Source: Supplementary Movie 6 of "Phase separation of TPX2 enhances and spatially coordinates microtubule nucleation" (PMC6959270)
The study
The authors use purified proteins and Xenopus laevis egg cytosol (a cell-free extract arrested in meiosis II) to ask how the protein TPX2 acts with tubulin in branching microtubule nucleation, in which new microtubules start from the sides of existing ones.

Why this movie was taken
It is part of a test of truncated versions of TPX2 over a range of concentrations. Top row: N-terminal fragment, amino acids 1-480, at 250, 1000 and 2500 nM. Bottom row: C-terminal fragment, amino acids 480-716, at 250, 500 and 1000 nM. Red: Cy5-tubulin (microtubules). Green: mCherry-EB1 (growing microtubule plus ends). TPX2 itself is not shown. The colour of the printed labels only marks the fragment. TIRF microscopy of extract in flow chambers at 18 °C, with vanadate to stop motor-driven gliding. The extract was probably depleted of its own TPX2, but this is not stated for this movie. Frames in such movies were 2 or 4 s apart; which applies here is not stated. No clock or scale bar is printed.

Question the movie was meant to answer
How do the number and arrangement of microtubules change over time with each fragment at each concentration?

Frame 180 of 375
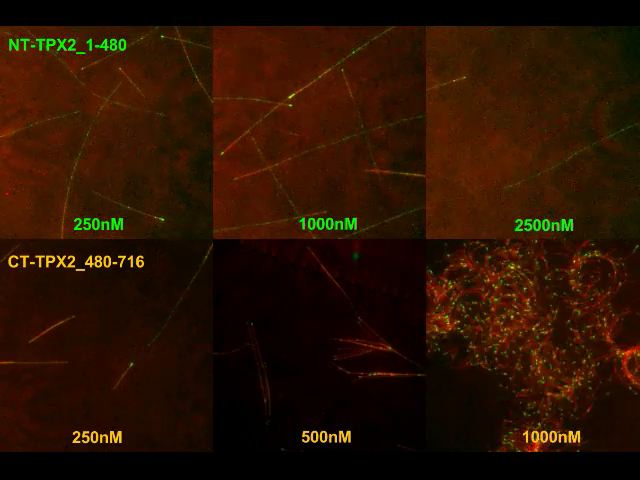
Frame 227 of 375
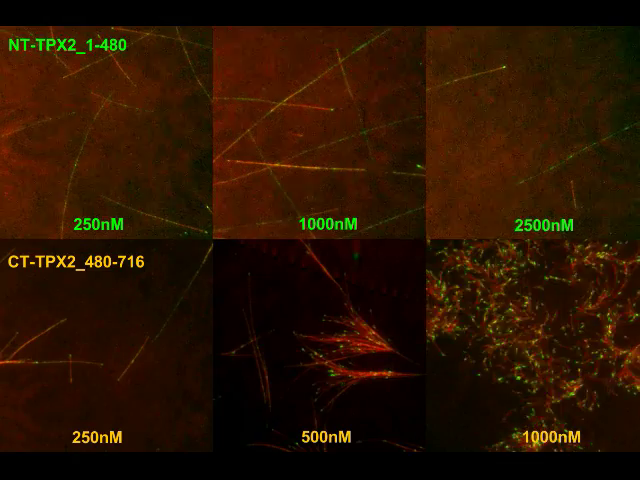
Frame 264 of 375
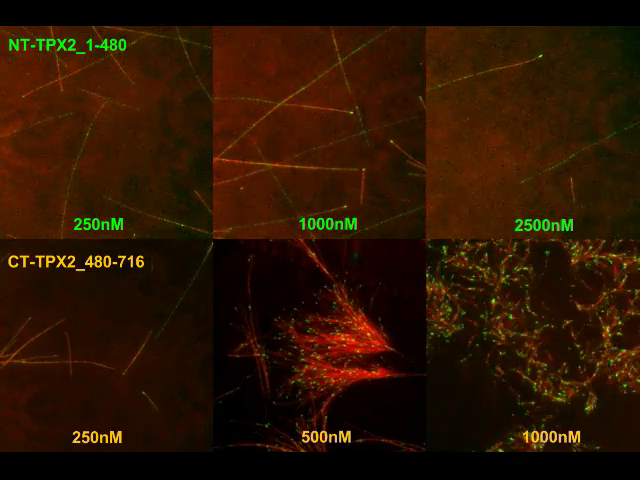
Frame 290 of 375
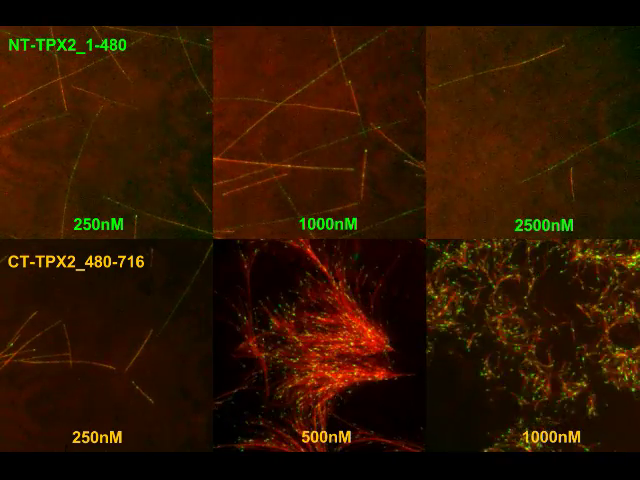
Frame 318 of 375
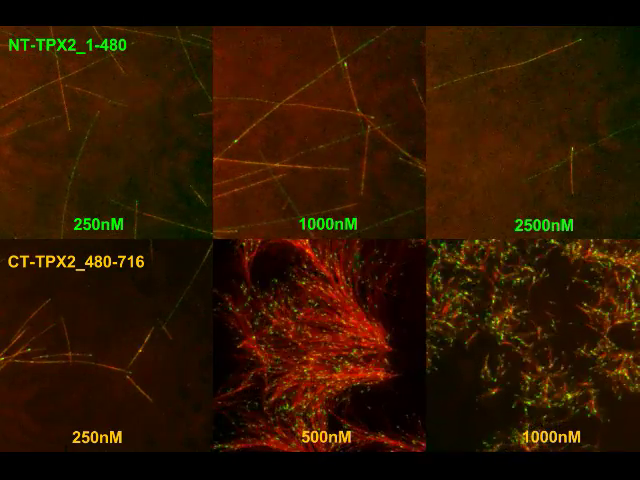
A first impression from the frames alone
Lattice overshoots, shrinks and partly recovers while EB1-marked ends stay numerous. Seen: after about frame 150 long curved bundles give way to short microtubules carrying EB1, with total lattice lowest near frame 276, then clusters thicken to the end. EB1 spots stay dense during the loss. Inference: the population moves to many short microtubules rather than losing growing ends. Recovery argues against bleaching alone or permanent tubulin exhaustion. Delayed feedback is possible: many ends lower free tubulin, catastrophe rises, depolymerisation returns tubulin after a GTP-exchange delay. Tubulin arriving from outside the field is another option. It could be one cycle of a damped oscillation.

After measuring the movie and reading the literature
Microtubule signal peaks, halves per tip, partly returns
In one dense branched network in frog egg cytosol, the fluorescent bodies of microtubules faded by about half while the number of growing tips stayed almost constant, then partly brightened again; the fading is common in related panels, the return was seen in only two of eight, and the cause is untested.

The tests that would settle the cause could not be run: unexposed fields at matched times, lifetimes of single ends, and free tubulin. What follows separates what is seen from what is guessed.

Seen, in 1 of 1 panel: with 1000 nM of the C-terminal fragment, tubulin signal peaks at frame 153, loses 44% of its gain by frame 264 and regains most of that by the end. EB1-marked ends go from 397 to 371, then 504. Focus, saturation and duplicated frames do not explain it. Long arcs vanish, gaps open and short EB1-capped pieces remain. Red per end halves.

How general is it? Eight panels in four movies, this one included, show a red fall after a peak. In 6 of 8, EB1 stays within about 11% or rises; in 2 of 8 it falls clearly. A clear later rise appears in 2 of 8: this panel and NoIDR_TB at 1000 nM, which has only a shoulder. Movie 9 does not reach a plateau.

The fall probably mixes turnover into shorter microtubules with bleaching. Single lattices that stay in place dim, one from 57 to 21 units, although another only from 43 to 36. Two panels with almost no microtubules also lose red. The same laboratory used snapshots to avoid bleaching. The shares cannot be separated.

The rise is not just more ends. From frame 276 to 370, ends and red per end each increase about 1.3-fold. Part is late filling: the lower right corner fills late while the centre goes 109, 48, 52. But the left-middle tile dips and recovers in place. This leaves room for feedback. Against it, growth speed falls steadily from 1.66 to 1.29 pixels per frame without recovering, and 6 of 8 panels show no clear recovery. One dip cannot show a cycle.

Tubulin limitation is also unproven. Speed drops only 8-14% from peak to trough, and the 500 nM panel carries more ends with no slowing. A study of spindles argues tubulin is not limiting in unconfined extract.

The paper plots the EB1 half of this, plateau and late rise (Supplementary Fig. 5F), and leaves saturation out of its rates; I found no mention of the tubulin fall. The nearest paper opened, a model of aster growth, predicts short microtubules kept up by nucleation when density promotes depolymerisation. What is left as new is the measured fall and partial return, of modest interest until bleaching is excluded.

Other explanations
1. Delayed feedback or one cycle of a damped oscillation (about 12%). For: red per end rises 1.3-fold after the trough; several tiles dip and recover; NoIDR_TB 1000 also dips and rises. Against: growth speed does not recover; soluble-red proxy stays at 12-14 with no rise during the loss (weak because of display scaling); no clear recovery in 6 of 8 panels; centre hardly recovers. Only one dip is recorded, so periodicity is untestable.
2. Bleaching or label loss as the main cause (about 18%). For: single lattices dim; red falls even in panels with almost no microtubules, FL25 from 79 to 42 and Syn_Pos 25 nM from 67 to 47; the same laboratory took snapshots to avoid bleaching. Against: arcs vanish and gaps open; N1000 mean red hardly falls. The constant-loss fit (R2 0.61) collapsed to a time constant under one frame and does not test this.
3. Movement out of the TIRF layer or sideways (about 7%): spot profiles constant, bundle lift-off not excluded.
4. Contrast rescaling (about 3%): no background step at the dip.

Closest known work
Nearest: PMC5207775 (opened, passages): autocatalytic aster model; saturation inevitable; if feedback promotes depolymerisation at high density the bulk consists of short microtubules made by nucleation and lost by depolymerisation. Same: sustained ends with short microtubules. Left as new: a measured fall and partial return of tubulin signal at near-constant end number in a TPX2-fragment network.
PMC6519983 (opened, passages): same type of assay, 8.3 um/min growth, snapshots used to avoid bleaching; reports self-similar networks over time, which does not predict the loss.
PMC5814149 (opened, passages): lifetimes about 16-20 s (60 s without MCAK); argues tubulin is not limiting in unconfined extract, against tubulin exhaustion.
PMC6959270 (source, opened): EB1 half only.
Oscillation and plus-end-density searches gave nothing closer; oscillations of purified tubulin are established knowledge, not opened here.

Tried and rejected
Refocusing, saturation, duplicate frames and crosstalk as the whole recovery were rejected. My first account, that recovery is mainly more ends, was rejected on my own numbers: ends and red per end each rise about 1.3-fold. EB1 lifetime is unusable in dense fields. Constant-loss fits were degenerate in all panels. FL500 background subtraction failed as the field filled. Movie 6 at 500 nM has a late fall in red minus background, but the background rises too, so it is not counted. Soluble tubulin cannot be measured reliably; the 500 nM background is clipped near zero.

